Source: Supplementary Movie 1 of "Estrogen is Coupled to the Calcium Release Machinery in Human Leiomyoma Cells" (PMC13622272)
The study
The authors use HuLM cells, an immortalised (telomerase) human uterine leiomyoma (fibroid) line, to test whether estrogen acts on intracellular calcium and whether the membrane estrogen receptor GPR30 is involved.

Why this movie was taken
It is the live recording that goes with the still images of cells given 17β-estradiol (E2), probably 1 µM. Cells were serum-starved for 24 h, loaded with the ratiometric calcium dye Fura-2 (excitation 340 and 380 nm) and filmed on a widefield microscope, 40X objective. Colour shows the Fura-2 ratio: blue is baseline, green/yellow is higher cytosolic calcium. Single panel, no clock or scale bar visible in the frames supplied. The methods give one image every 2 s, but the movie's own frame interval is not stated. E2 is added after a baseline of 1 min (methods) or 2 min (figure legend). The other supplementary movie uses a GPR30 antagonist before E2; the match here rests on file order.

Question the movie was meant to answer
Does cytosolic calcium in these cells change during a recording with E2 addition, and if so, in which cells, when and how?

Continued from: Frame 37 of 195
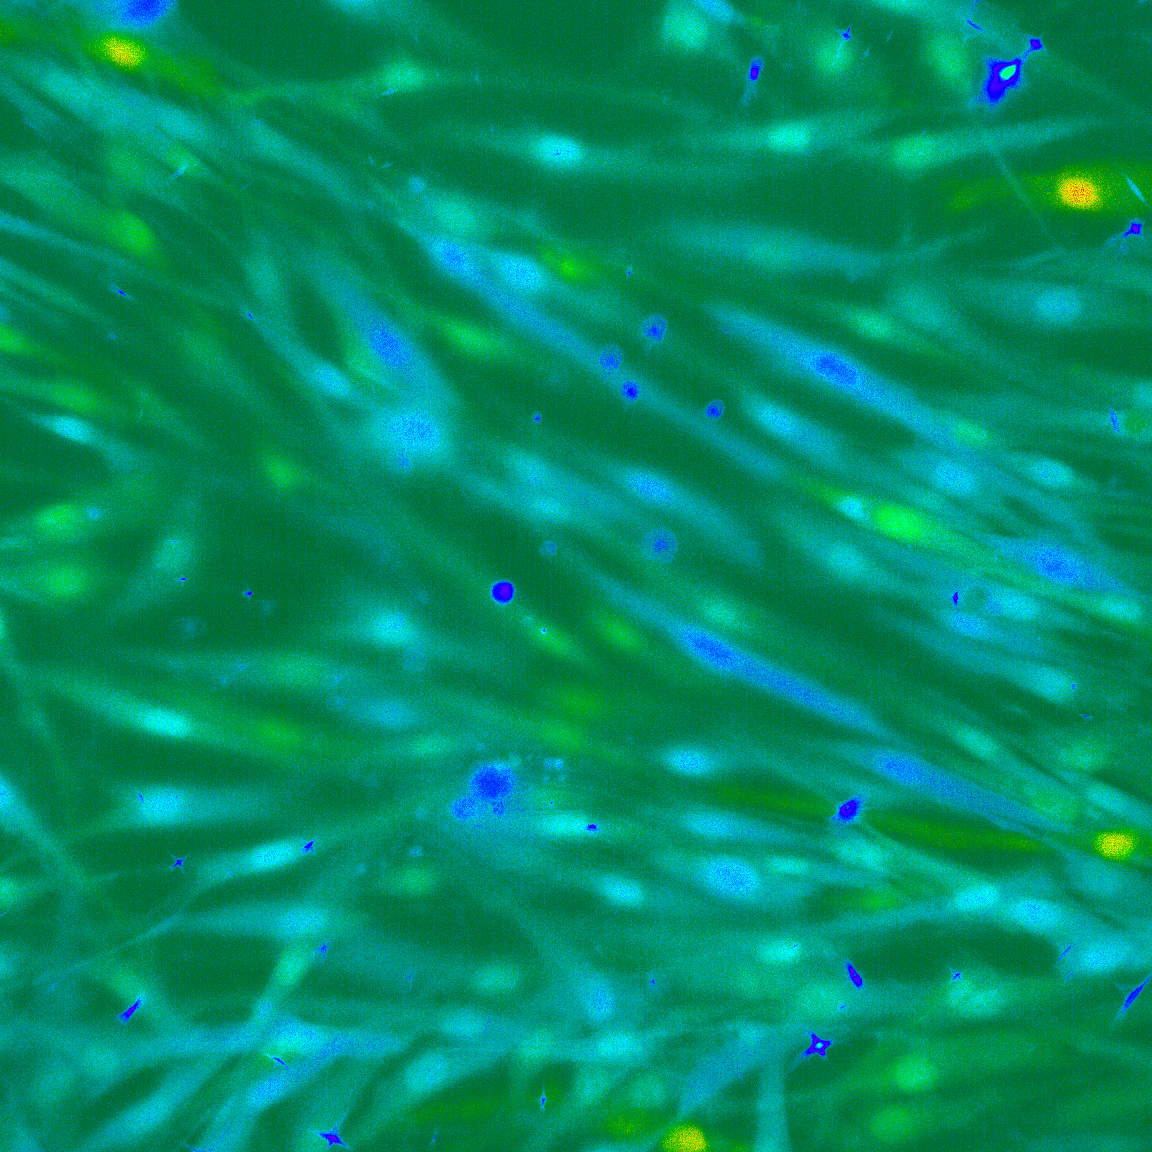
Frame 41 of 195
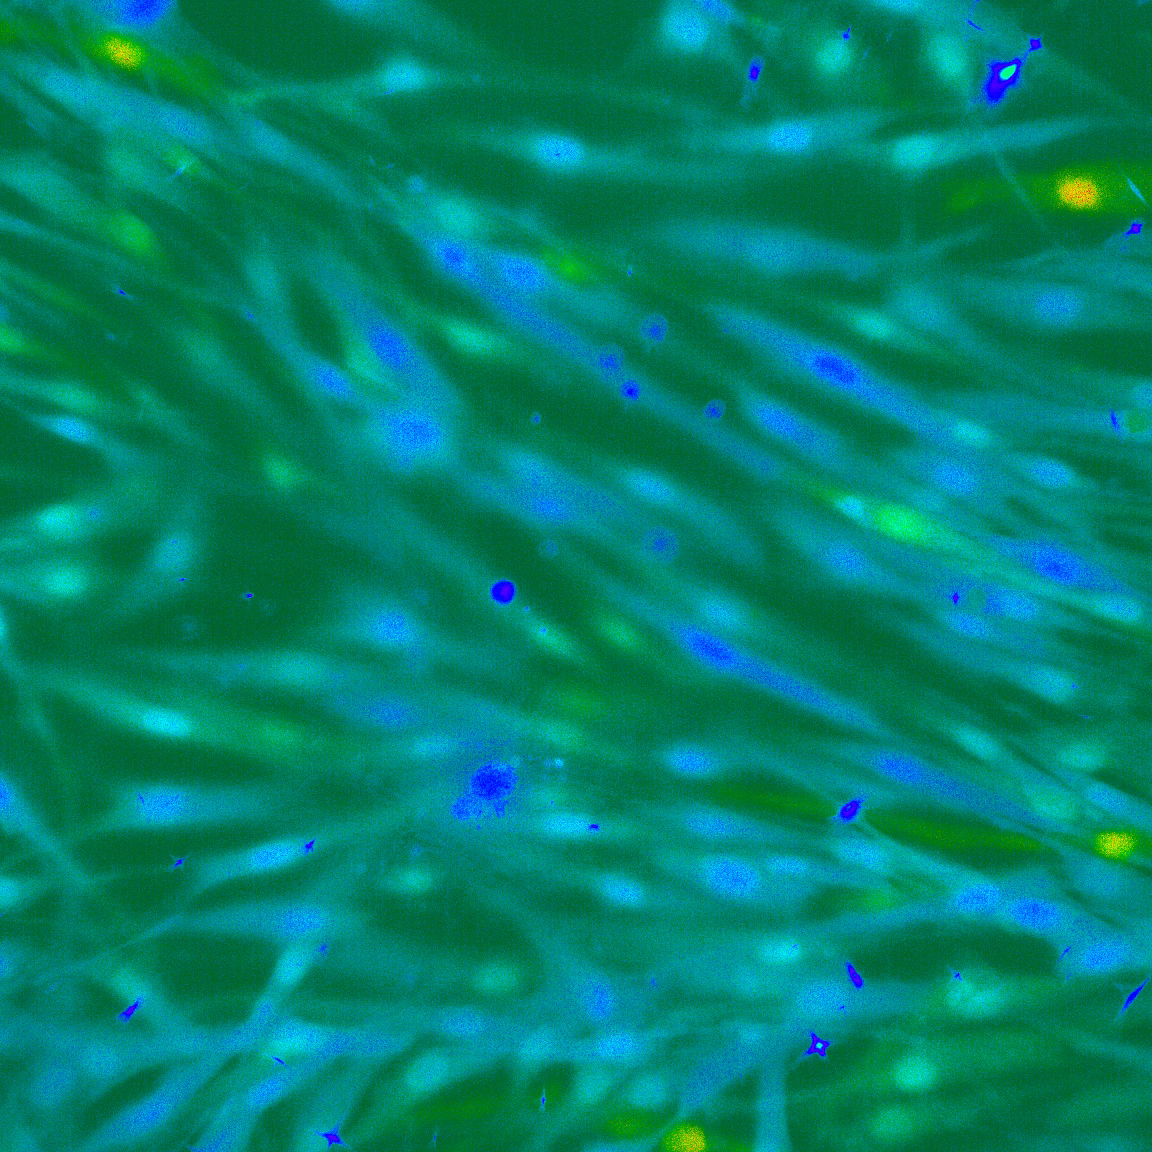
The sheet keeps recovering smoothly toward rest, and cells that had lagged are now joining in. Two neighbouring cells near the left edge and several along the top, whose nuclei were still clearly raised, fall steadily over these four frames. Slow recovery in these cells was therefore mostly a delay, which weakens the idea that sustained calcium entry was holding them up.

Many other nuclei, notably in the central bundle, now read below their surrounding cytoplasm, as they did at rest. The cell-free gaps stay nearly constant, so the fall belongs to the cells.

Pumps into the endoplasmic reticulum and out of the cell are probably outpacing a waning stimulus. Store depletion or receptor desensitisation could both end the release, and the frames cannot separate them. No cell fires again.

A minority of nuclei fall only slightly, and the strongest always-high cells hardly change. The low-ratio haze widening around the rounded pair may be drifting material, not calcium clearance.

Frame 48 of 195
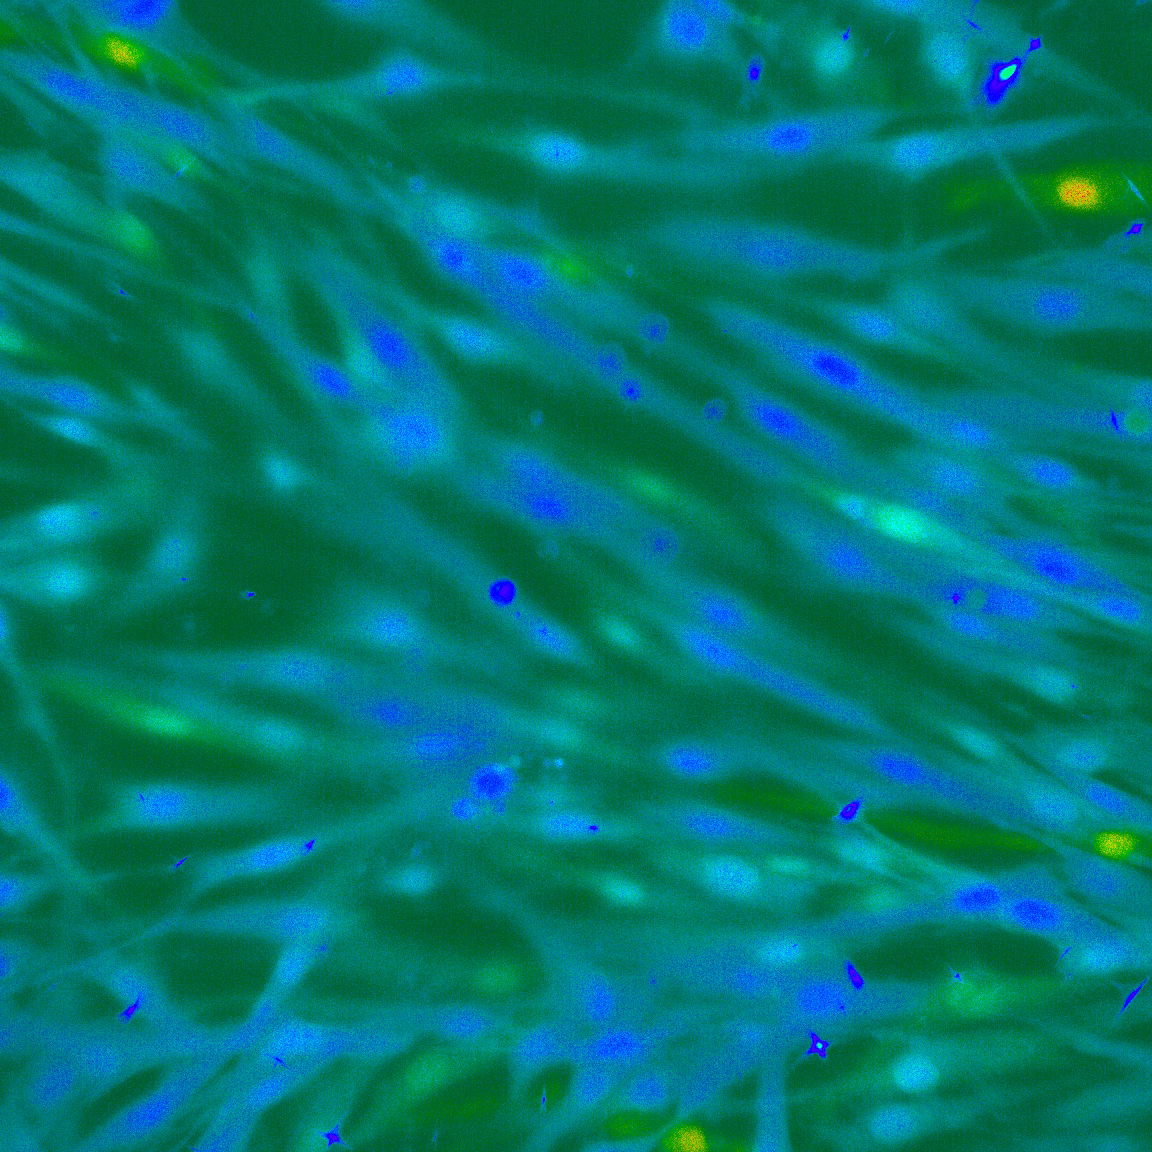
A minority of scattered cells now raise calcium again while most of the sheet keeps recovering toward rest, many nuclei now reading below their cytoplasm. A spindle cell in the central bundle and two cells in the lower bundles turn upward about midway through the interval. A long cell in the left half follows, its Fura-2 ratio climbing in the nucleus and along its processes; a few others rise more weakly. This revises the earlier picture of one shared transient without oscillation.

Unlike the first rise, these are staggered and isolated among falling neighbours, with no visible spread between cells, so a second bath-wide stimulus or field-wide correction is unlikely. Probably IP3 signalling persists and partly refilled stores release again, though renewed calcium entry could also do it. One rise per cell does not yet establish oscillation.

The low-ratio haze shifts away from the rounded pair, supporting drifting material. The strongest always-high cells still barely change.

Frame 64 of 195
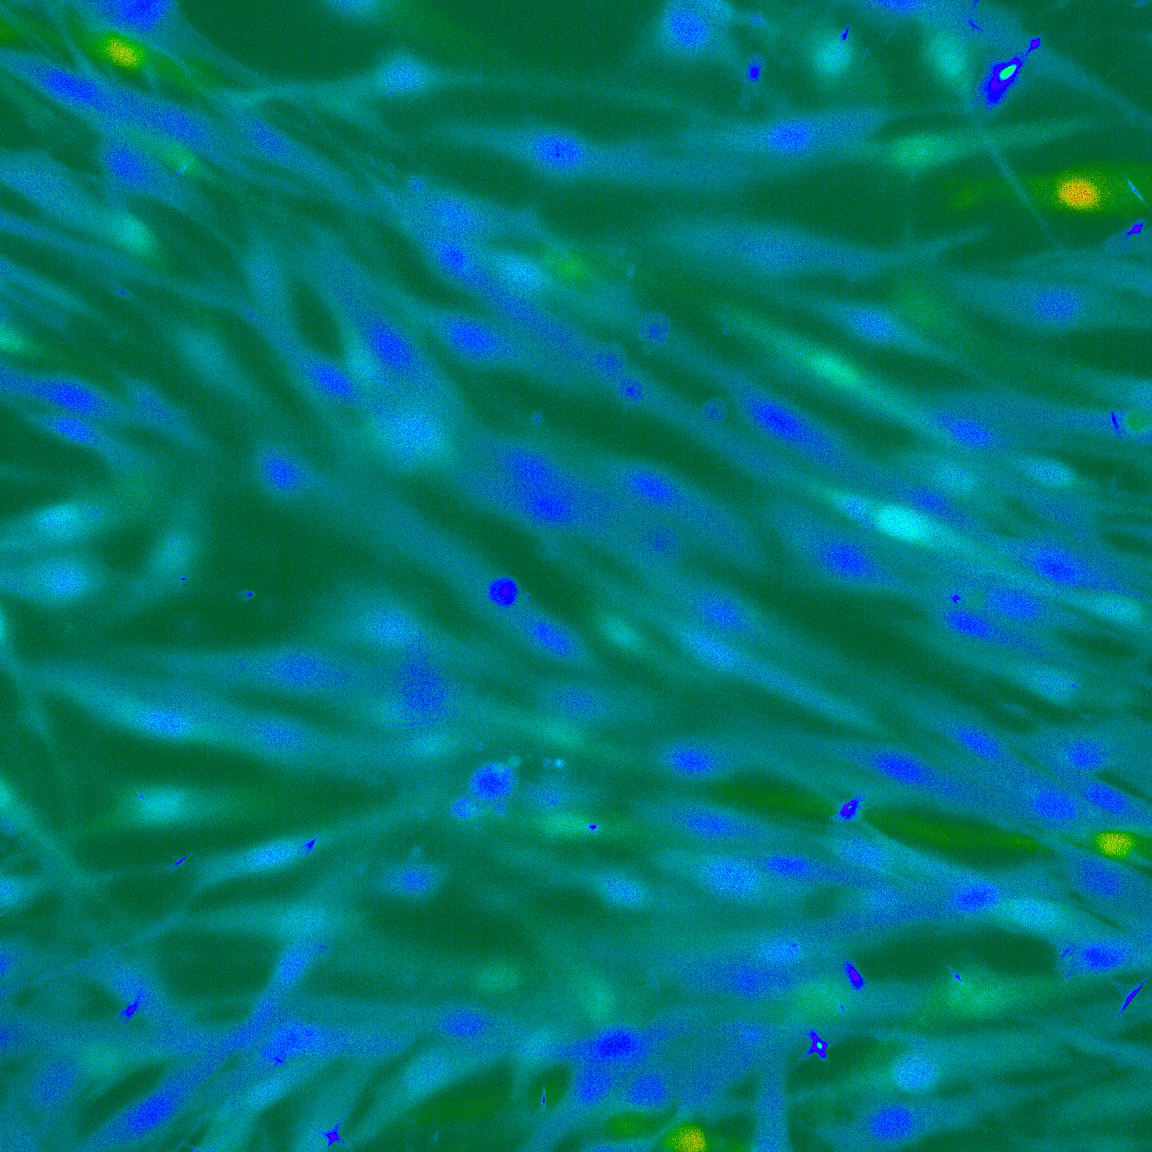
The fibroid sheet stops settling and stays partly raised, because about a third of its cells fire again while others clear. The typical nucleus remains about a sixth of its first rise above rest and does not fall further after about frame 56. These transients are spread through the whole interval, so they do not repeat the shared jump. The second risers seen last time, including the central-bundle spindle cell and the long cell in the left half, recover, some with nuclei below their cytoplasm again. A broad cell in the lower bundles peaks near frame 55 and falls, and several nearby rise later. These repeat rises show that stores can refill, or entry can resume.

Two long spindle cells are most telling. In each, the ratio rises first along one process and reaches the nucleus about three frames later: near frames 53 and 56 in one, 59 and 62 in the other, which had almost fully recovered. A signal crossing the cell this slowly favours regenerative release, probably through IP3 receptors primed by lingering agonist, over uniform channel entry, though local entry could start it. Their neighbours do not follow in sequence, so coupling looks weak. The 24 quiet frames before the rise argue against ordinary resting activity, but that baseline is short. The always-high cells barely change.

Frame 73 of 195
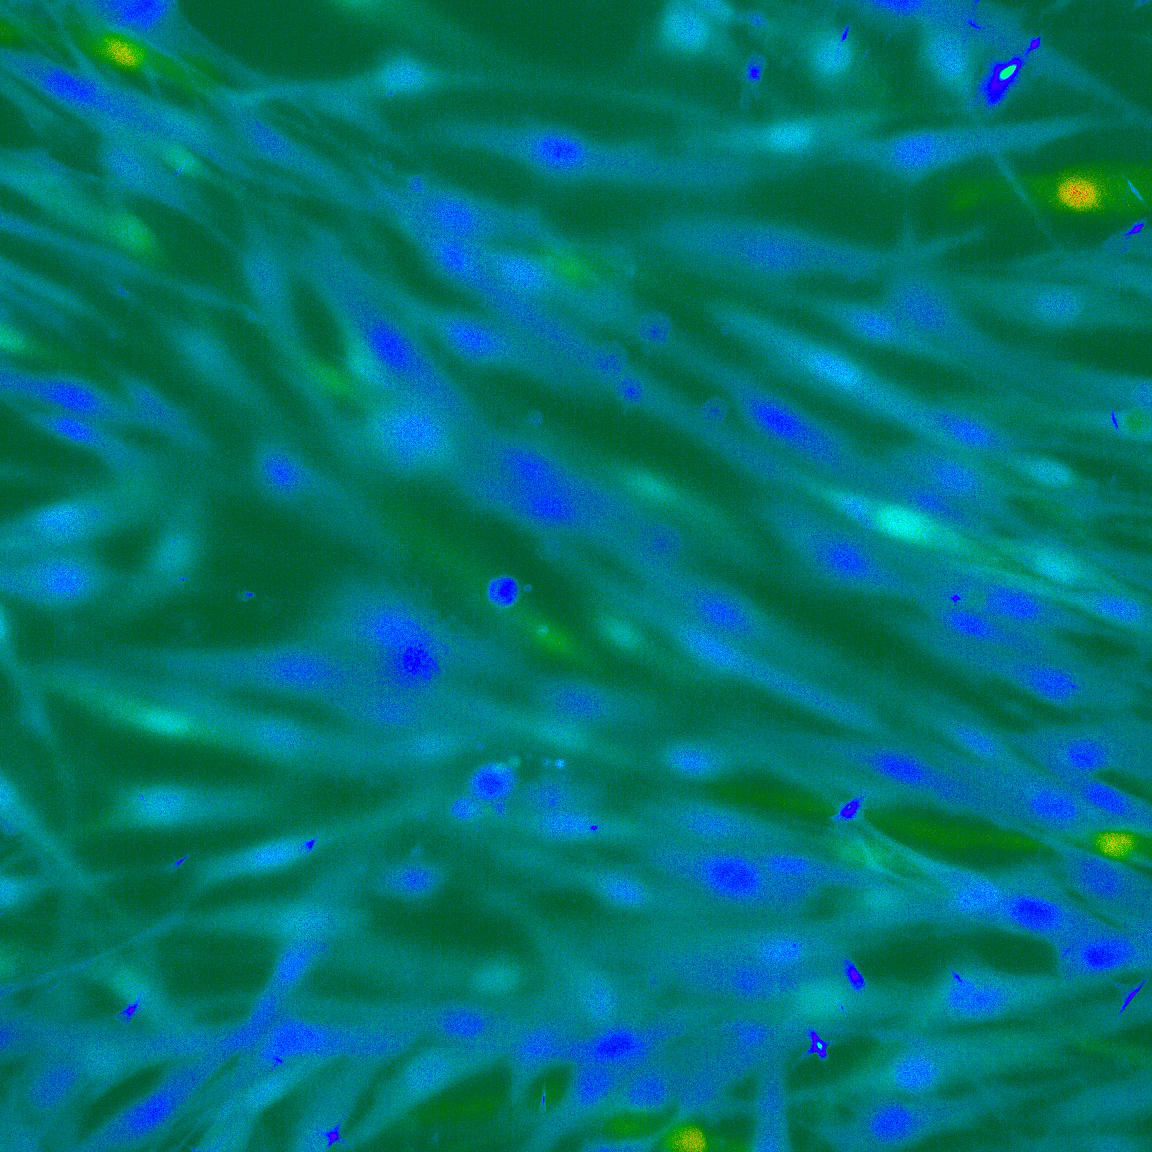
Single-cell calcium transients keep turning over in the fibroid sheet, and they are frequent enough that the sheet as a whole does not settle: the typical nucleus stays about a fifth of its first rise above rest. The activity is handed around between cells without building into another shared jump. Several cells that were raised along the top and in the lower bundles drop to a low nuclear ratio, while others start from rest. In the central region, one spindle cell climbs midway through the interval and begins to ease. A second then rises over about three frames, in its nucleus and along its upper process, and a third rises farther away in the left half.

Cells lying between these three stay low, so the staggered timing again looks like independent firing, not a wave passed through gap junctions. Their rise is more gradual than the first jump, which suits regenerative release from IP3 receptors slowly approaching threshold, though local entry remains possible. Lingering estradiol signalling would probably keep IP3 available, but spontaneous firing is not excluded.

The low-ratio patch shifts and sharpens, again fitting drifting material. The always-high cells hold steady.

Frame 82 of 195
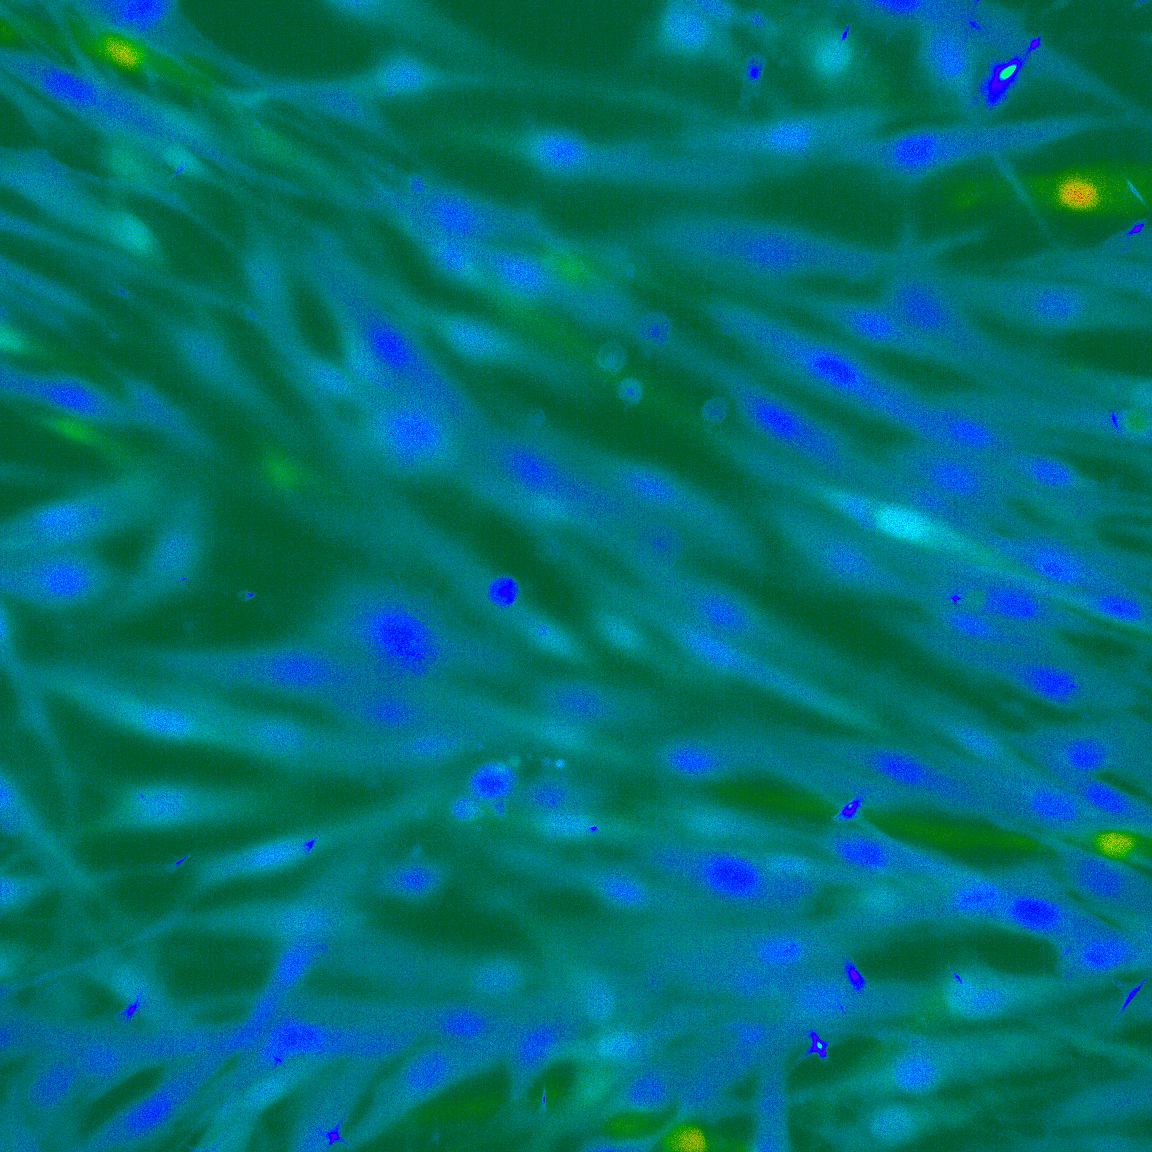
The fibroid sheet keeps exchanging active cells: the ones that were raised clear their calcium while others fire from rest. The raised cells in the center and left half fall over several frames, some back to low nuclei, and one beside the dim spindle areas on the right is mostly recovered within about three.

A cell near the left edge then rises within about three frames, its nucleus changing from low to clearly high. Another, farther into the left half, follows a few frames later, at about the same time as a thin spindle cell in the upper center. Cells in the lower bundles rise near the end. Cells between these sites show no matching rise, so independent firing still fits best.

Fast rise and slower fall suit regenerative release, probably through IP3 receptors, followed by pump clearance, though channel entry could do the same. One bright spindle cell in the central bundle declines only slightly, so it probably clears weakly or has continued influx. The always-high cells barely change.

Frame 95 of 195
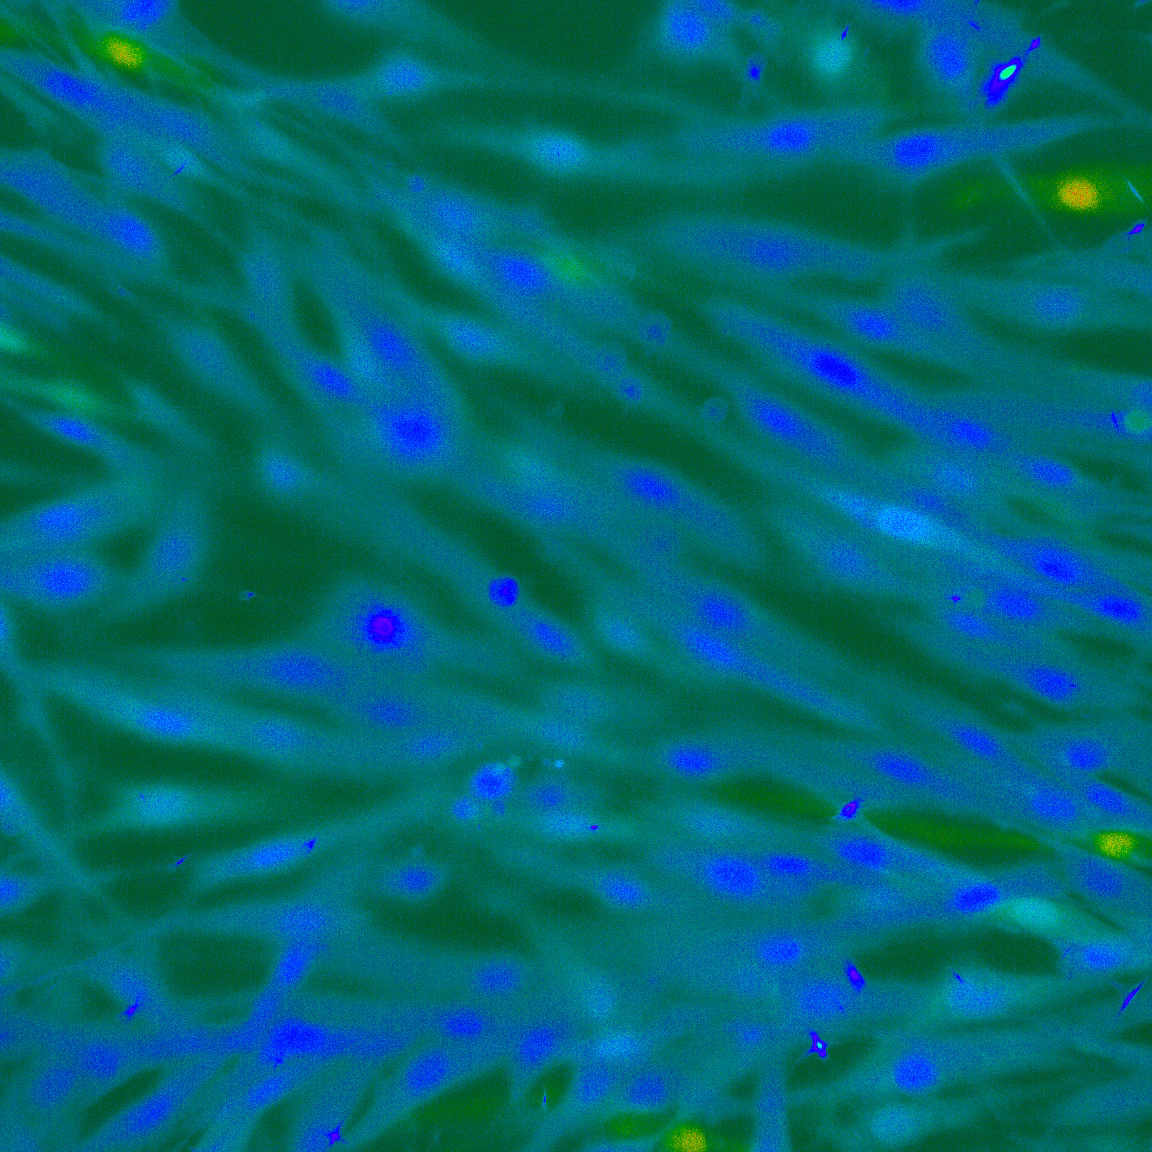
The fibroid sheet tips further toward rest: more cells clear calcium than fire, though single-cell transients continue. Near the left edge, the raised cell recovers within several frames, and only then does the cell directly beside it rise, its nucleus turning from low to high over about two frames. That lag past the first cell's recovery argues against a fast gap-junction wave, but a slower influence between the two is possible.

Recovery rates differ widely. One cell in the upper left clears within a few frames, while another in the left half fades gradually throughout, probably reflecting different pump strength or remaining release. Cells in the lower bundles peak early and fall, then one at their right rises abruptly at the end. A central cell rises more slowly. The bright central-bundle spindle cell now declines clearly, so it was clearing slowly rather than locked high.

The low-ratio haze has condensed into a compact round body, probably a floating cell or debris settling into focus, not calcium clearance.

